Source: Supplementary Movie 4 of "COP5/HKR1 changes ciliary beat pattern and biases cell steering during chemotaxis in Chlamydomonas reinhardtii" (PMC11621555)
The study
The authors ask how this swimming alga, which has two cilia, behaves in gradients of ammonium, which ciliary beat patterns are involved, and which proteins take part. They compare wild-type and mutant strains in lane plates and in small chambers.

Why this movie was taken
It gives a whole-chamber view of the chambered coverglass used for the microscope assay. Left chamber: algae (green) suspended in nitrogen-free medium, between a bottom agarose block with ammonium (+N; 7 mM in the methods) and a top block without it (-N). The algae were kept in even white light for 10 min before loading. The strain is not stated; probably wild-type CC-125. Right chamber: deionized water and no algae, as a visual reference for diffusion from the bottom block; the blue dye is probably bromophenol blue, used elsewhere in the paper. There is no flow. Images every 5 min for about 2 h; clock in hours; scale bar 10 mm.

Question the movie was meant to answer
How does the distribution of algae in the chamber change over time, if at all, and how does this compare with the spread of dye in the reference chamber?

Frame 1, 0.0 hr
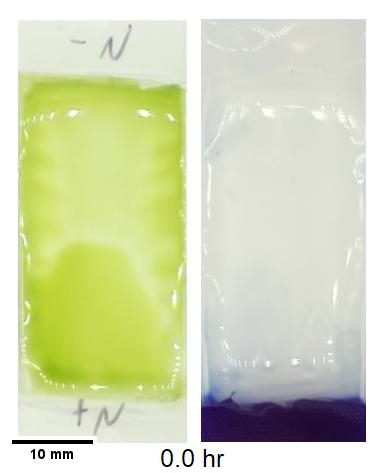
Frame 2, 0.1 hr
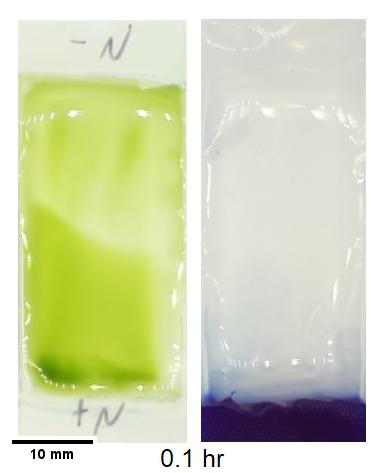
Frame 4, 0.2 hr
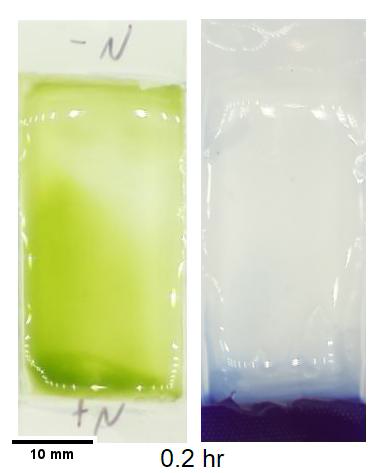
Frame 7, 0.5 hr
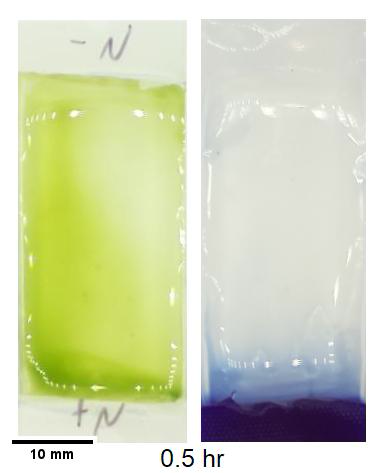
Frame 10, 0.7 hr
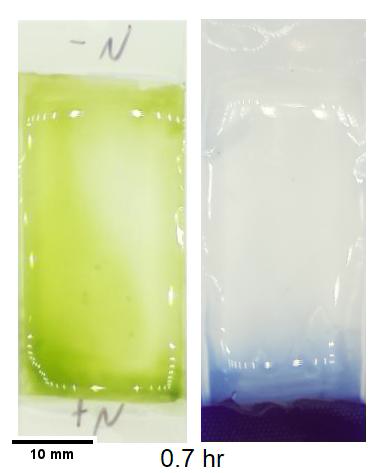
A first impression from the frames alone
Dense layer forms beside ammonium within about 5 min and persists for tens of minutes, while dye spreads the opposite way. Seen: the band beside +N deepens sharply between frames 1 and 2, becomes continuous by frames 3-4 and is still there at 0.5-0.7 hr, while reference dye only spreads smoothly out of its block. Established: passive diffusion of cells would erase such a layer rather than build it, and freely swimming Chlamydomonas should blur a layer a few millimetres deep within this time. Inference: ammonium-dependent attraction or retention is the simplest biological account, and it acts within minutes. Chamber-scale flow early on, settling and an uneven start prevent proof.

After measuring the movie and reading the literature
Early algal layer beside ammonium: probably flow
In one chamber, a dark band of algae builds up beside the ammonium block within five minutes, but it is lopsided and temporary, and in one sister movie of the same assay the liquid itself seems to drift toward the ammonium, so the band is not good evidence of fast attraction.

No test in this dataset can settle what built the layer: there is no chamber with two -N blocks, paralysed cells or beads. What follows separates what is seen from what is inferred.

Seen, in one chamber: pigment beside the +N block nearly doubles between the first two frames (OD 0.092 to 0.177), stays high to 0.2 hr, then falls to 0.111 at 0.7 hr and 0.066 near 1.3 hr, with partial recovery. The +N/-N edge ratio goes 0.98, 3.15, then about 1.4. The observation is confirmed, but total measured pigment also rises 21% in the first step, and the layer is lopsided: the left part of the ammonium face gains while its right end empties. A straight gradient does not predict that. Moving liquid does, and fits the sharp dense sheet whose left edge travels 6.9 mm away from ammonium in 5 min.

Because 5-min sampling hides flow, I tracked Movie 2, the same assay filmed at 60-70 s. There 1857 of 2117 tracks go sourceward, but 1179 of them or so belong to one coherent stream, whose neighbours agree to 3-4 um/s. A fit to all tracks places the remaining swimmers in a frame drifting 47 um/s toward the source, better than zero drift by 136 log-likelihood units; simulated flow-free swimmers, biased or not, gave almost no gain. Only 21 of 2117 tracks are near rest. About the drifting centre 346 of 762 swimmers head sourceward, no excess. Homogeneous medium shows no drift.

Against this: a simpler ring fit gives drift only when the stream is excluded, and zero to -22 um/s otherwise; the fitted drift changes over the 10 s; collective swimming cannot be excluded without beads; and the COP5 knockout lacks the sourceward excess in Fig. 5B, which favours taxis unless flow differed between loadings. That flow like this acted in the main movie is inference; the driver is unknown.

The paper calls the gradient flow-free. I found neither this layer nor a drift correction in the passages read. Its lane response peaks around 6 h; the nearest paper's dish ratio is 1.49 at 3 h.

Ammonium chemotaxis in this alga is not in doubt. This early layer is weak evidence for it. I put flow and loading at about 70%, rapid attraction at about 15%. Decisive tests: two -N blocks, paralysed cells and beads, imaged every few seconds.

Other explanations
1. Ammonium attraction within minutes (about 15% as main cause). For: real gain beside +N; ammonium chemotaxis is established; the COP5 knockout goes 83 to source vs 147 to sink against wild type 725 vs 97. Against: lopsided, declines while dye still spreads; lane index peaks around 6 h and dish index is 1.49 at 3 h, though those geometries are longer; 346 of 762 swimmers sourceward once drift is removed.
2. Retention by ammonium of cells brought by flow: not excluded and compatible. For: band outlasts the sharp front. Against: the right part of the same face empties at first.
3. Settling or gravity current: part of the main reading; no depth view.
4. Phototaxis or uneven light (about 5%): lower-left favoured; no light map.
5. Optical: meniscus depth and block edge can explain dark rims and part of persistence. Blank regions are stable, so exposure cannot give the doubling. The 21% rise in total OD is unexplained.
6. For Movie 2: coherent collective swimming rather than liquid drift. The 2023 paper reports collective migration in this species. Against: 3-4 um/s local scatter and near absence of resting cells. No tracer beads, so not excluded.

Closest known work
Nearest: PMC10319813 (Nelson 2023, opened in part). Same cue and agarose blocks; CI 1.49 at 3 h and 3.72 at 6 h; pf14 below 1.22 by 12 h. Differs: dish, hours, paralysed control. Left over as new: only the minute-scale transient in this chamber, which I attribute mainly to flow, and the drift seen in Movie 2.
PMC11621555 (source, opened): same assay; sourceward movement read as taxis.
PMC4844308 (opened, passages): vegetative cells and pregametes are attracted by ammonium; no minute-scale layer in the passages seen.
PMC4823988 (opened, passages): Chlamydomonas distribution shaped by flow plus motility and photoresponse; bubble-driven.
PMC12806025, PMC3297605, PMC8289190: search openings only, not opened (bioconvection, biased-motion statistics, flow-free devices).

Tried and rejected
- Exposure or display change as cause of the first step: blank regions stable.
- Persistence as proof of active retention: edge ratio falls 3.15 to about 1.4, then partly recovers.
- Dye contrast as evidence: water without cells and another solute; dye leaving and cells nearing are not opposites of one process.
- Movie 2 as independent support for fast taxis: weakened by checks.
- Ring fit as the main drift test: result depends on which tracks are dropped, so replaced by the full mixture fit.
- Apparent bias away from source after subtracting the stream's velocity (31% sourceward; also weakly): not claimed, swimmers may sit at another depth.
- Static-pattern test: contaminated by the scale bar; repeated without it, peak at zero shift but weak, 0.155 (last step of that script failed).

